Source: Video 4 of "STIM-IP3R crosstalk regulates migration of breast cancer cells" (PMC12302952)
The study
The authors delete the endoplasmic reticulum calcium sensors STIM1 and STIM2, singly or together, in human breast cancer cells. They test how this affects cell migration and calcium release through IP3 receptors, the calcium release channels of the endoplasmic reticulum.

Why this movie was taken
It is one of a set comparing wild-type, single-knockout and double-knockout cells. Here MDA-MB-231 cells lack both STIM1 and STIM2. They are loaded with Cal-520 (grey, brighter when cytosolic calcium rises), caged IP3, and EGTA, a calcium buffer that limits calcium spread between neighbouring release sites. External calcium is kept low (70 µM) to avoid store-operated calcium entry. A 1-s pulse of 405-nm light at 10 s (frame 500) releases the IP3. Imaging is by TIRF, which shows only the region next to the coverslip, at 50 frames per second, for 10 s before and 60 s after uncaging. Field about 53 by 44 µm (220 nm per pixel). The bar at lower left is the grey-level intensity scale (100 to 250).

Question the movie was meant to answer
When both STIM proteins are missing, does calcium change after IP3 is released, and if so where, when and over how much of the cell?

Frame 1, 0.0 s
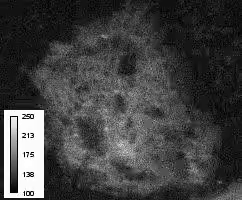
A single MDA-MB-231 breast cancer cell lies spread on the coverslip, with part of a neighbour at one corner, and TIRF reports only the thin layer of cytosol against its basal membrane. Just inside that membrane, the endoplasmic reticulum (ER) stores calcium that SERCA pumps load into it. IP3 receptors in the ER membrane open when they bind IP3 together with some cytosolic calcium, so calcium from one channel can recruit its neighbours, giving a local puff or, if sites couple, a cell-wide rise. STIM1 and STIM2 normally sense falling ER calcium and open Orai channels in the plasma membrane to refill the store. This cell lacks both, and low external calcium limits entry anyway, so a response to IP3 should come mainly from the store, with EGTA tending to keep release sites separate.

The cell is now in its resting state, 10 s before uncaging: Cal-520 is dim across the whole footprint, with no sharp, intense spot that would suggest a puff. The brighter patch near the lower middle probably reflects closer adhesion or more dye-filled cytosol, and the dark patches lifted membrane or organelles excluding dye; one frame cannot rule out small calcium differences.

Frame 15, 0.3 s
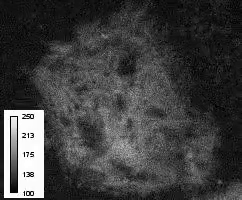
The cell stays at rest, with its IP3 still caged and its IP3 receptors showing no detectable release beneath the basal membrane. Over these 0.3 s no point brightens; instead Cal-520 dims by about 5% over the whole footprint. So fast and even a fall, right after illumination starts, more likely reflects the dye bleaching or entering a dark state than calcium leaving the cytosol.

The brighter patch near the lower middle and the dark, dye-poor areas keep their places. In other cells, IP3-evoked puffs rise within tens of milliseconds and usually fade within a few hundred, so a patch this broad and steady fits uneven adhesion or dye-filled cytosol better than an active release site, though a slow local calcium difference remains possible. Losing both STIM proteins therefore causes no obvious spontaneous release in this brief window, but the quiet says nothing yet about how full the ER store is or whether its receptors can respond to IP3.

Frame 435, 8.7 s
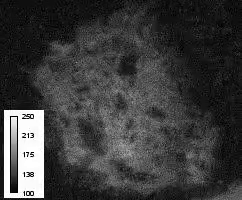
The cell stays at rest through almost all of the baseline but probably makes one small spontaneous release. At 4.7 s a faint Cal-520 focus appears beside an elongated dye-poor area between the cell centre and the edge, and it is gone about 0.1 s later. It stands clearly above flicker, so a few IP3 receptors probably opened on the cell's own resting IP3, with no spread. Otherwise calcium leak and entry are apparently balanced by SERCA uptake and by plasma membrane pumps that export calcium.

The bright patch and the dye-poor areas persist in the same places, which strengthens the earlier reading of them as cell structure rather than active release sites. The footprint and the neighbouring cell both dim by about 5%, so bleaching is likelier than a fall in calcium. Without either STIM protein, resting calcium beneath the membrane is therefore stable and release is rare while IP3 is still caged. This level is the reference for the response to uncaging, about 1.3 s away.

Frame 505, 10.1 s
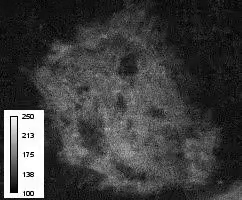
The cell holds its resting level until the flash, then Cal-520 steps up as uncaging starts. No puff appears from 8.7 to 10.0 s. At 10.1 s, about 0.1 s into the 1-s pulse, the whole footprint is about 10% brighter, far beyond frame-to-frame flicker, and the neighbouring cell brightens too. A rise this prompt and even could be a small diffuse calcium release. It could also be an effect of the 405-nm light on the dye, such as reviving dark-state molecules, so it cannot yet be called a calcium response.

On top of the step, a faint focus brightens in a peripheral lobe of the cell, by clearly more than its surroundings. This is probably the first IP3 receptor site to open, though one frame leaves it uncertain. IP3 is still accumulating, since photolysis continues throughout the pulse. Receptors must bind IP3 and also be activated by calcium before sites open together, and EGTA slows recruitment between sites, so most of the cell has not yet had time to respond.

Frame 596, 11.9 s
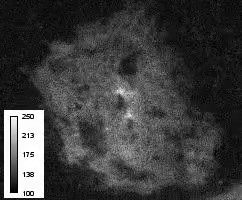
The cell now releases calcium from its ER in brief local puffs, so its IP3 receptors still open and its store still holds releasable calcium without either STIM protein. The faint site in the peripheral lobe smoulders through the early pulse, then flares at 10.7 s as an intense Cal-520 spot 1-2 µm across. It is gone by 11.0 s, as expected of a receptor cluster that opens together and soon closes while calcium diffuses away and binds EGTA. It fires again, more weakly, at 11.2 s, so its receptors recover within about half a second.

A separate central site fires at 11.5 s. Two more foci about 6 µm apart light up near the cell centre at 11.9 s, absent 0.1 s earlier. The hazy glow between them could mean that one site recruited the other, or that two sites fired independently and their calcium spread.

No wave crosses the cell. The footprint-wide step at the start of the flash eases but persists at about 7% after the 405-nm light ends, so it was not merely fluorescence excited by that light. A small diffuse calcium rise and a lasting light effect on the dye both remain possible.

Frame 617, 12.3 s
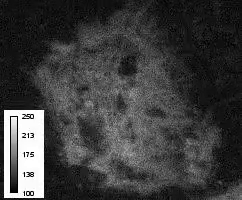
The two central release sites shut down almost together, and the cell clears their calcium within about 0.1 s. Both foci and the haze between them are gone from the Cal-520 signal by 12.0 s, and neither returns by 12.3 s. The haze was therefore transient calcium around the sites, although its loss does not settle whether one site recruited the other.

IP3 usually outlasts a puff by seconds in other cells, so the receptors probably closed because high local calcium inhibited them or their openings ended by chance, rather than because IP3 ran out. Diffusion and EGTA binding would then remove the local excess quickly, with SERCA returning calcium to the ER more slowly.

No wave spreads from these sites and the footprint holds the slightly raised level it has had since the flash, so release remains local without either STIM. A faint spot to one side of the former foci barely exceeds flicker and cannot be called a puff.

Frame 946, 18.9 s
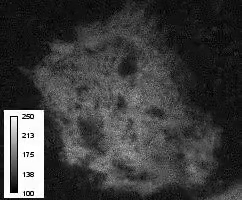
The cell keeps firing local puffs for at least 8 s after the uncaging pulse ended. The site in the peripheral lobe builds up from 12.4 s, flares from 13.0 to 13.2 s and again at 13.7 s, so the cluster that answered the flash first fires repeatedly. Another site, just above the bright lower patch, fires at 13.8 s. At 16.7 s a Cal-520 spot 1-2 µm across flares near the cell centre, at the same place as one of the two foci of 11.9 s, and at 18.8 s a site about 2 µm from it fires. Each is gone within a few tenths of a second, with no spread across the cell.

Repeated firing at fixed spots supports the earlier view that sites shut because of inhibition or chance closing: enough IP3 probably remains to open a cluster, and the ER still holds releasable calcium without STIM-driven refilling. SERCA probably recaptures much of what each puff releases. Between puffs the footprint stays at its post-flash level through 18.9 s, perhaps edging upward, with no wave. EGTA probably helps keep the sites isolated.

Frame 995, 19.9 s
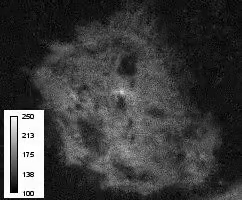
An IP3 receptor cluster near the cell centre fires almost 9 s after the uncaging pulse ended, so the cell probably still contains enough IP3, and its ER enough calcium, for local release without either STIM. The puff appears as a Cal-520 focus about 2 µm across with a faint halo, just beside a small dye-poor area, and was absent less than 0.2 s earlier. So fast a rise fits several receptors in the cluster opening nearly together through calcium-induced recruitment, with the halo probably calcium diffusing out before EGTA captures it.

The site matches the 16.7 s puff and one focus of the 11.9 s pair to within about 0.3 µm, so the same fixed cluster has probably reopened after recovering from inhibition. A weaker puff about 11 µm away stands above flicker at the same moment; the two could coincide by chance, and nothing bright joins them, so this is not evidence of coupling. No wave crosses the footprint, and how the puff ends is not yet visible.

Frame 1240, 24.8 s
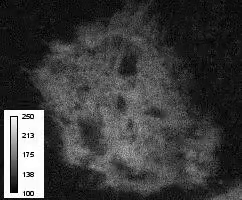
The central receptor cluster stays open for one to two tenths of a second, then closes, and the cell clears its calcium: the Cal-520 focus and halo are gone by 20.2 s and seed no wave. Release then moves to other sites. At 20.4 s a focus near the same central region and another about 14 µm away, beside the bright lower patch, light up together; the latter fires again at 22.0 s. A bright puff appears about 2 µm inside the margin of the peripheral lobe at 21.9 s, and central sites fire at 23.6 and 23.8 s. From then to 24.8 s no further puff is seen.

These sites are scattered and brief, so independent, chance-driven firing of separate clusters fits better than a travelling wave, and enough IP3 probably persists more than 12 s after uncaging ended. Between puffs the footprint has risen slightly above its level just after the flash. This slow, diffuse change could be calcium leaving the ER faster than SERCA and plasma membrane pumps remove it, though a slight change in cell adhesion could also contribute. The ER can still supply releasable calcium without either STIM.

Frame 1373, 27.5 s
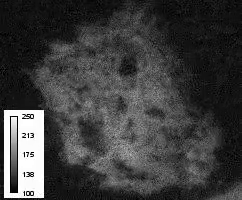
The cell is relatively quiet from 24.8 to 27.5 s, but its IP3 receptors have not stopped: a clear puff fires just inside the upper cell margin at 26.6 s and is gone within about 0.1 s. A faint central focus at 25.7 s is probably a smaller release by fewer receptors. So releasable ER, and enough IP3 to open a cluster, reach this edge of the cell too, more than 15 s after uncaging ended.

The central site that fired at 11.9, 16.7 and 19.9 s stays quiet. With puffs starting at scattered sites by chance, a gap of a second or two needs no special cause, though falling IP3 or partial store depletion without STIM-driven refilling could contribute; cytosolic Cal-520 does not measure ER calcium. The footprint stays slightly brighter than just after the flash, with no wave, so the broad rise seen by 24.8 s holds between puffs.

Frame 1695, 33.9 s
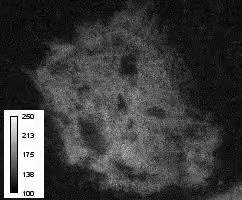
The cell goes on firing local puffs from 27.5 to 33.9 s, up to about 23 s after uncaging ended. A bright Cal-520 focus flares near the cell centre at 28.3 s, the site beside the bright lower patch fires at 29.7 s, and another bright, broader puff appears in the central region at 32.5 s. Weaker foci at 27.8, 30.3 to 30.5 and 33.1 s are mostly central, and one at 30.5 s lies at the spot that fired at 11.9, 16.7 and 19.9 s. Each is gone within one or two tenths of a second.

Release has therefore not ended or clearly slowed: without either STIM, enough IP3 probably remains and the ER still holds enough calcium to drive clear puffs at many sites. Between puffs the footprint has risen to roughly 12-17% above its level just before the flash, most of it in the step at the flash and the rest gradually since about 12 s. The gradual part goes against the dimming expected from bleaching, so a small diffuse rise in cytosolic calcium is likely, though closer adhesion could add to it.

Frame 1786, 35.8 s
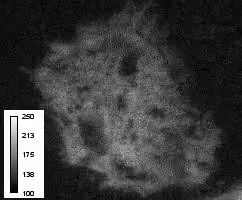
The cell keeps releasing calcium locally about 24 s after uncaging ended, so enough IP3 and ER calcium probably remain for IP3 receptor clusters to fire without either STIM. A puff appears in the central region at 34.3 s. Just after 35.1 s a Cal-520 focus 1-2 µm across lights up near the cell centre between two small dye-poor areas, at the same place as the second focus of the 11.9 s pair, and it is gone 0.3 s later. By 35.5 s a more diffuse focus has appeared about 7 µm away, close to the other site of that pair, and it too has faded by 35.8 s.

These puffs are weaker than the flare at 10.7 s. The sequence could mean that calcium from one site primed the other, but no bright path joins them and EGTA should capture calcium over that distance, so independent firing is likelier. Reuse of these central positions 24 s later fits fixed clusters that recover and fire again. No wave crosses the footprint.

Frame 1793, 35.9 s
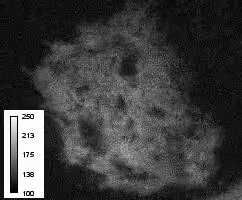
The cell is back at its level between puffs and stays there from 35.8 to 35.9 s, with no new puff. Neither of the two central sites that lit up around 35.1 to 35.5 s brightens again, and Cal-520 differences across the footprint, including around the small dye-poor areas, are no larger than flicker.

No halo lingers around either site and no brightening travels outward, so within about half a second of the second puff the released calcium has fallen below what Cal-520 can detect here. Diffusion and EGTA binding probably did most of this, with SERCA recapturing calcium more slowly. The pair of puffs therefore did not seed a wider response in this cell lacking both STIMs. A tenth of a second is too short to tell whether the receptors are inhibited or simply have not reopened by chance, and it says nothing new about IP3 or store content.

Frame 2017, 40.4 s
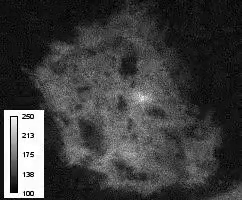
The cell now releases calcium from many IP3 receptor clusters in quick succession, 25 to 29 s after uncaging ended. Weak Cal-520 foci begin at 36.1 s, mostly central. At 37.1 s the site between the two small dye-poor areas, active at 11.9 and 35.1 s, fires again, and at 37.4 s another central site follows. Two foci light up together at 38.1 s, that same central site and one in the bright lower patch. A brighter, compact puff fires beside a small dye-poor area at 38.9 s, a weaker one at 39.8 s, and at 40.4 s a site about 3.5 µm from the 37.4 s focus flares with a halo a few micrometres wide, probably calcium diffusing out before EGTA captures it.

The sites light up in no spatial order, and some fire repeatedly, so independent, chance-driven firing of fixed clusters is likelier than a travelling wave. Without either STIM, enough ER calcium and probably IP3 remain for puffs at more than one per second. The rest of the footprint stays at the slightly raised level it has held since about 30 s, so puffs remain local.

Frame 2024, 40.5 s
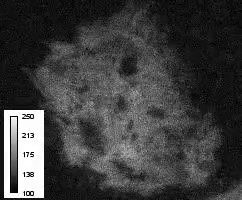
The third receptor cluster closes and the cell clears most of its local calcium within about 0.1 s. The intense Cal-520 focus and most of its halo are gone by 40.5 s, so that halo was transient calcium around an open site, not a lasting structure. Such a fast loss means the channels must have stopped or sharply reduced their release, probably through calcium inhibition or chance closing. Diffusion and EGTA binding would then disperse the calcium before slower SERCA uptake contributes much.

A faint brightness remains about 2 µm from the former peak, on the side toward a small dye-poor area. It could be residual calcium or a weak neighbouring opening, but it barely exceeds flicker. No other site lights up and the footprint stays at its level between puffs, so this puff, though one of the clearer late ones, has not recruited a wave. Without either STIM, the cell can therefore still end a release and clear the local calcium quickly.

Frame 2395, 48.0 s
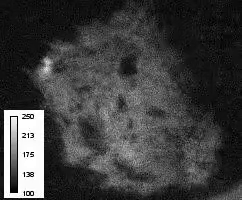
An IP3 receptor site at the cell margin now releases calcium strongly, 37 s after uncaging ended, and it has done so before. At 48.0 s a Cal-520 flare about 2 by 4 µm, among the brightest late events, stands just inside the margin near a thin protrusion. A flare of the same two-lobed shape stood at this spot at 41.6 s and was absent in between. Its lobes could be neighbouring clusters, one perhaps recruiting the other, or calcium from a single site spreading within thin, confined cytosol. Firing nearly as strongly again after 6 s shows that this edge of the ER still holds or has regained releasable calcium without STIM-driven refilling.

The cell centre is busy as well. The site between two small dye-poor areas fires at 44.8 s, and the one active at 11.9, 16.7 and 19.9 s fires at 47.6 s, among many weaker foci from 43.0 to 46.8 s. Release is therefore frequent but still local, with no wave, and enough IP3 probably remains. The footprint stays slightly above its level before the flash. Whether the margin flare spreads or closes is not yet visible.

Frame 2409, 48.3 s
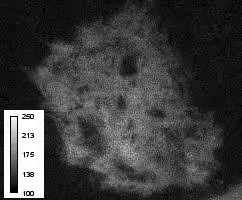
The IP3 receptors at the cell margin shut, and the cell clears most of their calcium within about 0.1 s, so even this strong late release ends as a local puff. The two-lobed Cal-520 flare has collapsed by 48.1 s. The lobe farther from the protrusion is almost gone, while a soft glow remains at the other and sinks close to its surroundings by 48.2 to 48.3 s.

The fast drop fits channels closing while calcium diffuses away and binds EGTA. The brief remainder could be calcium lingering in thin edge cytosol or a few receptors closing later. The unequal fading gives some support to two neighbouring clusters, though one release site with uneven spread remains possible.

No brightening moves inward and the rest of the footprint does not change. Without either STIM, the cell therefore still confines and ends a strong release at its edge.

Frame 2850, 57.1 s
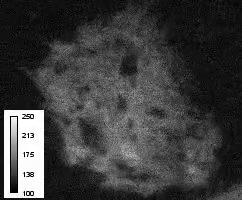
The cell keeps firing local puffs from 48.3 to 57.1 s, up to 46 s after uncaging began, so enough IP3 probably remains and its ER still holds releasable calcium without either STIM. A compact central puff appears at 49.9 s, and at 51.2 s a focus 1-2 µm across lights up beside a small dye-poor area near the cell centre. At 51.7 s two separate sites fire together, one of them the central site between two small dye-poor areas. The strongest release of this stretch is an intense focus about 2 µm inside the cell margin at 55.5 s; the same spot had fired more weakly at 53.2 s. The margin site by the thin protrusion also reopens faintly at 48.7 and 53.0 s, so it has not shut down for good.

Each puff is gone within about 0.1 s and none spreads into a wave. Weaker foci between them fit openings of only a few channels, or puffs caught as they rise or fade. The footprint stays slightly above its level before the flash without rising further, so export and uptake now roughly balance leak and these releases.

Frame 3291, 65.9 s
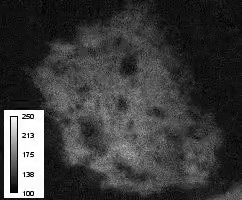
The cell still releases calcium in scattered local puffs from 57.1 to 65.9 s, up to 55 s after uncaging ended, but they are weaker than before. Modest Cal-520 foci appear in the central region at 57.3 and 61.7 s, beside the bright lower patch at 61.9 s and nearer a cell edge at 63.7 s, among many fainter ones. A focus at 64.6 s lies where the faint spontaneous one appeared at 4.7 s, so that spot is probably a real release site that can open with little IP3. The upper margin site of 26.6 s also reopens weakly.

The number of events has not clearly fallen, yet none matches the strong puffs seen up to 55.5 s. Fewer channels opening together, as the cell breaks down IP3, or a smaller driving force from a partly depleted store without STIM-driven refilling could explain this; chance is also possible, and Cal-520 cannot separate them.

The footprint dims by a few percent over this stretch but remains above its level before the flash. Bleaching, a slow return of cytosolic calcium, or both would do this.

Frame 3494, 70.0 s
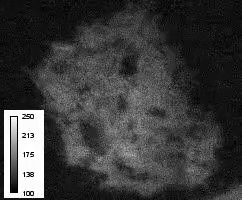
The cell is still firing local puffs as the recording ends, 56 to 58 s after uncaging ended. At 67.3 s a Cal-520 focus appears at the edge of the bright lower patch, beside the elongated dye-poor area, together with a second about 9 µm away. A clear puff fires in the central region at 68.2 s, close to the sites active since 11.9 s. The lower focus is gone by 68.0 s, returns at the same place at 69.3 s and has gone again by 70.0 s; it also fired at 20.4, 22.0, 29.7 and 61.9 s. Such repeats at one spot fit a fixed receptor cluster reopening after inhibition wears off. The patch itself persists, so it still looks structural, though it contains a release site.

No focus spreads into a wave. The footprint is dimming but ends roughly 6-11% brighter than just before the flash. Over the minute after uncaging, this cell without STIM1 and STIM2 thus released calcium as many brief local puffs at recurring sites, over a small, cell-wide rise in Cal-520. Whether they are rarer or weaker than in wild-type cells needs many companion cells.

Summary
The endoplasmic reticulum (ER) stores calcium and releases it through IP3 receptor clusters, which open together when IP3 and local calcium rise. EGTA tends to keep clusters separate, while SERCA and export pumps should restore the resting level. Before uncaging at 10 s, this cell lacking STIM1 and STIM2 is nearly silent, with one faint focus at 4.7 s. At the flash Cal-520 steps up by about 10% over the footprint. A peripheral site flares at 10.7 s and fires repeatedly until 13.7 s; two central foci follow at 11.9 s. Puffs then continue for the whole minute without a long pause: about 100 are detectable when the movie is sampled every 0.12 s, so the true number is higher. Clear ones include 16.7, 19.9, 21.9, 28.3, 32.5, 37.1, 38.9, 40.4, 49.9, 55.5 and 68.2 s, and two flares at the same marginal site at 41.6 and 48.0 s. Puffs after 57 s are mostly weaker, not clearly rarer. Most last one or two tenths of a second or less and none becomes a wave. Between puffs the footprint climbs to roughly 12-17% above its pre-flash level by 30-45 s, then partly declines.

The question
Yes: calcium changes after IP3 release without either STIM. The clear change is local, at sites one to a few micrometres across, about fifty of them, mostly central but also near the edges. The clearest frames are 10.7, 11.9, 28.3, 40.4, 41.6, 48.0 and 55.5 s; those at 12.0, 40.5 and 48.1 s show rapid endings. A much smaller, slow brightening covers the whole footprint. Its initial step also occurs in the neighbouring cell and in the companion wild-type movie, so part of it may be an effect of the flash on the dye. The slow part is probably diffuse calcium, though adhesion could contribute.

The movie answers clearly that release occurs, stays local and persists for at least 58 s after the pulse. In other cells, deleting both STIMs leaves 50-70% of the normal ER store (PMC6153602), which fits. The companion wild-type cell shows puffs too, in numbers whose ratio to this cell depends on the detection threshold, so single cells cannot show whether STIM loss altered release. TIRF also misses deeper release.

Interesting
1. The same spots fire again and again: one central site about ten times, another at 11.9, 16.7, 19.9, 30.5, 36.4 and 47.6 s, and one beside the lower patch six times. In other cells puffs arise at immobile receptors next to ER-plasma membrane junctions, where STIM1 gathers on depletion (PMC5686115). Recurrence is clear here; that such sites do not need STIM is a reasonable guess. Tagging IP3 receptors and junctions in these cells would test it.

2. Strong puffs beside a thin protrusion at 41.6 and 48.0 s show that releasable ER reaches the cell margin and can release strongly again within 6 s. They could deliver calcium to adhesion or actin machinery there. The release is clear; its function is a guess from one site. Imaging ER, adhesions and calcium together in moving cells, with local uncaging, would test it.

3. The slow footprint-wide rise may be diffuse ER release distinct from puffs, as described in other cells (PMC7253181), or calcium left over from many puffs. Confidence is low, because the flash itself and adhesion can change brightness. A calcium-insensitive dye and cells without caged IP3 would separate these.

